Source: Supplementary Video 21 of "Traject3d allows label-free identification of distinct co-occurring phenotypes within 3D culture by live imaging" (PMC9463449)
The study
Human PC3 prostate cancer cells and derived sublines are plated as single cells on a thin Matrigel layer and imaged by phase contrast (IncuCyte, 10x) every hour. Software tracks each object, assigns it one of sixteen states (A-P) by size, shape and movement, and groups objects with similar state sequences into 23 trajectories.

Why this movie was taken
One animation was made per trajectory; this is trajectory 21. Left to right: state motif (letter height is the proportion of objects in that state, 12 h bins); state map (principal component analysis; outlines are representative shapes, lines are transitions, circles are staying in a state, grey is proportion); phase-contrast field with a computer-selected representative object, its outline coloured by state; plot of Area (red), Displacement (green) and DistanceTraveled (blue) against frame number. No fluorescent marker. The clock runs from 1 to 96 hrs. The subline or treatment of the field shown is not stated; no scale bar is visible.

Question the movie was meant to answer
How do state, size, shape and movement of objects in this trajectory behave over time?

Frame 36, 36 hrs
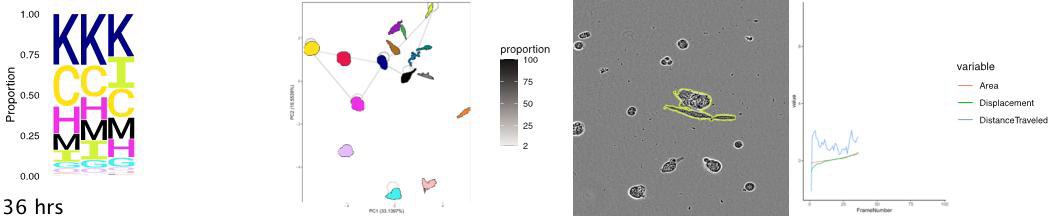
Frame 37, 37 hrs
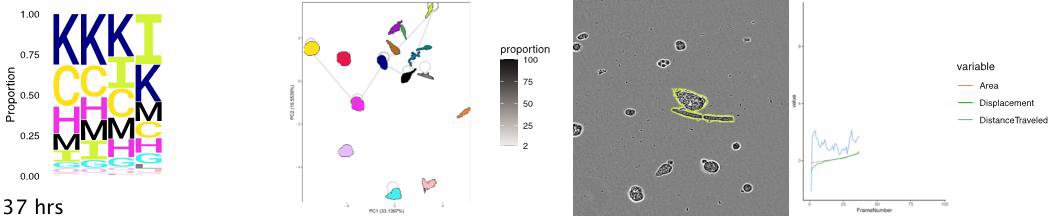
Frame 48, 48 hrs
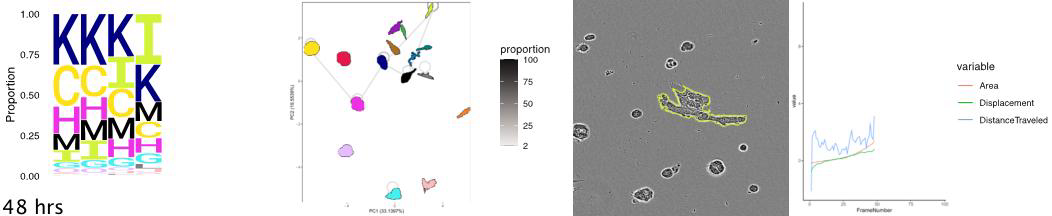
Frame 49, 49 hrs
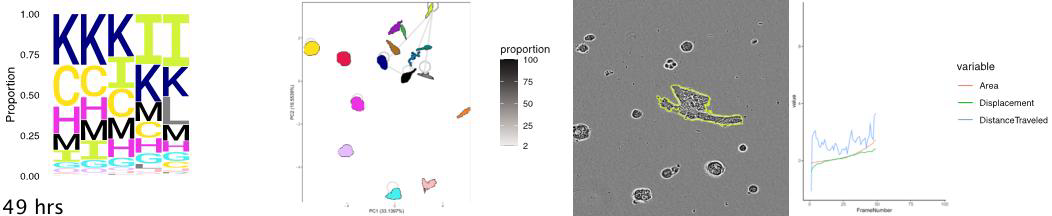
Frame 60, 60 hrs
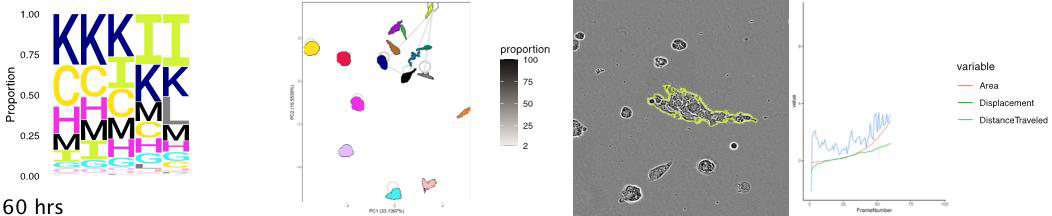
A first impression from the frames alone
The cluster that converts to invasive spreading is the one touching spindle cells. Seen: after compacting by 24 hrs, the tracked cluster bulges and protrudes from about 30 hrs while spindles lie along its flank. It then turns angular as contact widens (43 to 48 hrs) and forms one mass by 55 hrs. Compact clusters below it, without an adjoining spindle row, stay rounded much longer, some to 96 hrs. Inference: spindle neighbours may trigger or guide the switch from tension-dominated cohesion to matrix spreading, by traction, by a remodelled matrix track, or by local signals. The notes treat the switch as intrinsic competition between tension and spreading. Alternatives are chance, cluster size, or selection of this object because it ended large.

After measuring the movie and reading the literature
Cluster spreads beside spindle cells; contact not required
In this field the one clump of prostate cancer cells touching a spindle row joined it and spread first, but 2 of 8 tracked neighbours spread later with no spindle contact seen, so contact looks unnecessary and whether it speeds spreading is untested.

The deciding test could not be run: time from spindle contact to spreading, matched for size, age and subline. This movie holds one contacted clump. A numerical test of protrusion direction failed because drawn outlines contaminate the mask.

The event the reader saw is real. A chain of cells draws in to a compact cluster by about 24 h, and a spindle row grows up beside it. The outline takes in both bodies at 30-31 h, parts them at 32-35 h, and mostly joins them from 36 h. The cluster is angular by the forties and one sheet by 54-55 h. Inclusion of the spindles explains part of the label change, with exceptions at 35 and 42 h and an elongated label before any row existed.

The contrast the reader drew does not hold as a rule. Besides the 1 of 1 touching clump, 2 of 8 tracked neighbours spread with no spindle contact seen. The cleaner is the left clump: 283 px at 72 h to 530 px at 80 h, form factor falling, with a gap of 8-12 px to the nearest mass. The top-right clump spreads at 76-84 h while abutting a compact clump that stays compact. Size alone fails, since the left clump converts smaller than two clumps that stay round. The tracked cluster's first lobes point off the contact face, judged by eye.

Several results go against my reading. The touched clump is the earliest of nine, by about 40 h over the two counted converters. A thread to the spindles at 28-29 h means contact precedes or coincides with protrusion. The left clump's nearest mass is the tracked sheet, and brief contact between hourly frames cannot be excluded. Two of the six non-converters do not grow. In trajectory 7, a round clump touched by an elongated strand is absorbed between 49 and 60 h.

Other movies offer limited support: in 2 of 5 a compact multicellular object spreads or protrudes without spindle contact seen (trajectories 14 and 17).

The source paper pictures this object in Fig. 3e and Supplementary Fig. 11B, accepts merging as real, and leaves open autonomous versus neighbour effects. Supplementary Figs 10 and 12 were read only by caption. Leaders enabling follower invasion is known in labelled breast spheroids (PMC9343607).

Seen: merger, and spreading without visible spindle contact. Untested: why any clump switches, and whether contact hastens it.

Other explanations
1. Contact hastens but is not required: about 12%. For: earliest of nine; trajectory 7's round clump is drawn out and absorbed within about 10 h of touch while other clumps in view stay round. Against: off-contact protrusion. Untested.
2. Contact is required: under 5%. Against: the untouched left clump.
3. Elongated cells already in the cluster: it forms from a chain of at least five bodies, several elongated, at 3-11 h. Plausible contributor, about 15% as main cause; those cells cannot be followed.
4. Size threshold as sole cause: about 5%. The left clump converts at about 283-347 px while clumps of about 440 and 717 px stay round. Size of the tracked cluster alone was not measured like its neighbours, because the mask includes spindles and outline.
5. Nearness to the spread mass or a diffusible signal: about 8%. For: left clump 8-12 px away converts, LOW_L at about 70 px does not. Against: top-right converts at about 28 px while LOW_R at 25-28 px does not; RT at 10-14 px and TOP_L at 4-13 px do not. RT does not grow, which weakens its weight.
6. Display selection: the object is chosen by closeness to a consensus sequence, so a large merged object is expected. A bias in what is shown, not a cause.

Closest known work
Nearest opened, besides the source: PMC9343607 (passages): invasive 4T1 cells sort to the spheroid edge and lead non-invasive 67NR cells; cooperative invasion is defined there. Same idea; differs in labelled mixed breast lines, collagen, perturbation. What is left as new here: only the untested possibility that touching an elongated group hastens opening of a compact PC3 clump (two unmatched events).
PMC9463449 (source, opened in part): same object pictured; merging recognised.
PMC3554680 (abstract only; opening refused, no calls left): PC3 clusters in Matrigel migrate better than single cells, N-cadherin dependent; spindle contact not mentioned in the abstract seen.
PMC11078555, PMC11665421 (abstracts only): contractility modes and unjamming in spheroid escape. The literature search was four queries and not exhaustive.

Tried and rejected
Segmentation and tracking of eight neighbours: detects the left conversion, so lasting roundness of LOW_R and LOW_L is meaningful; it merges the top pair after about 70 h, so the top-right case rests on pictures. Phase halo as a conversion clock: rejected, because drawn outlines alter it on the tracked object and it also falls in LOW_RR, which shrinks. Dark-body segmentation for protrusion direction: failed (613 px in frame 35 is an outline error), so direction is by eye. Panel jumps of up to about 20 px are recentring; frame 94 is mis-centred by about 65 px and excluded. Narrowed from my first draft: clone identity is no longer stated as the explanation shown, and solitary elongation in trajectories 7 and 16 is no longer counted as the same event.

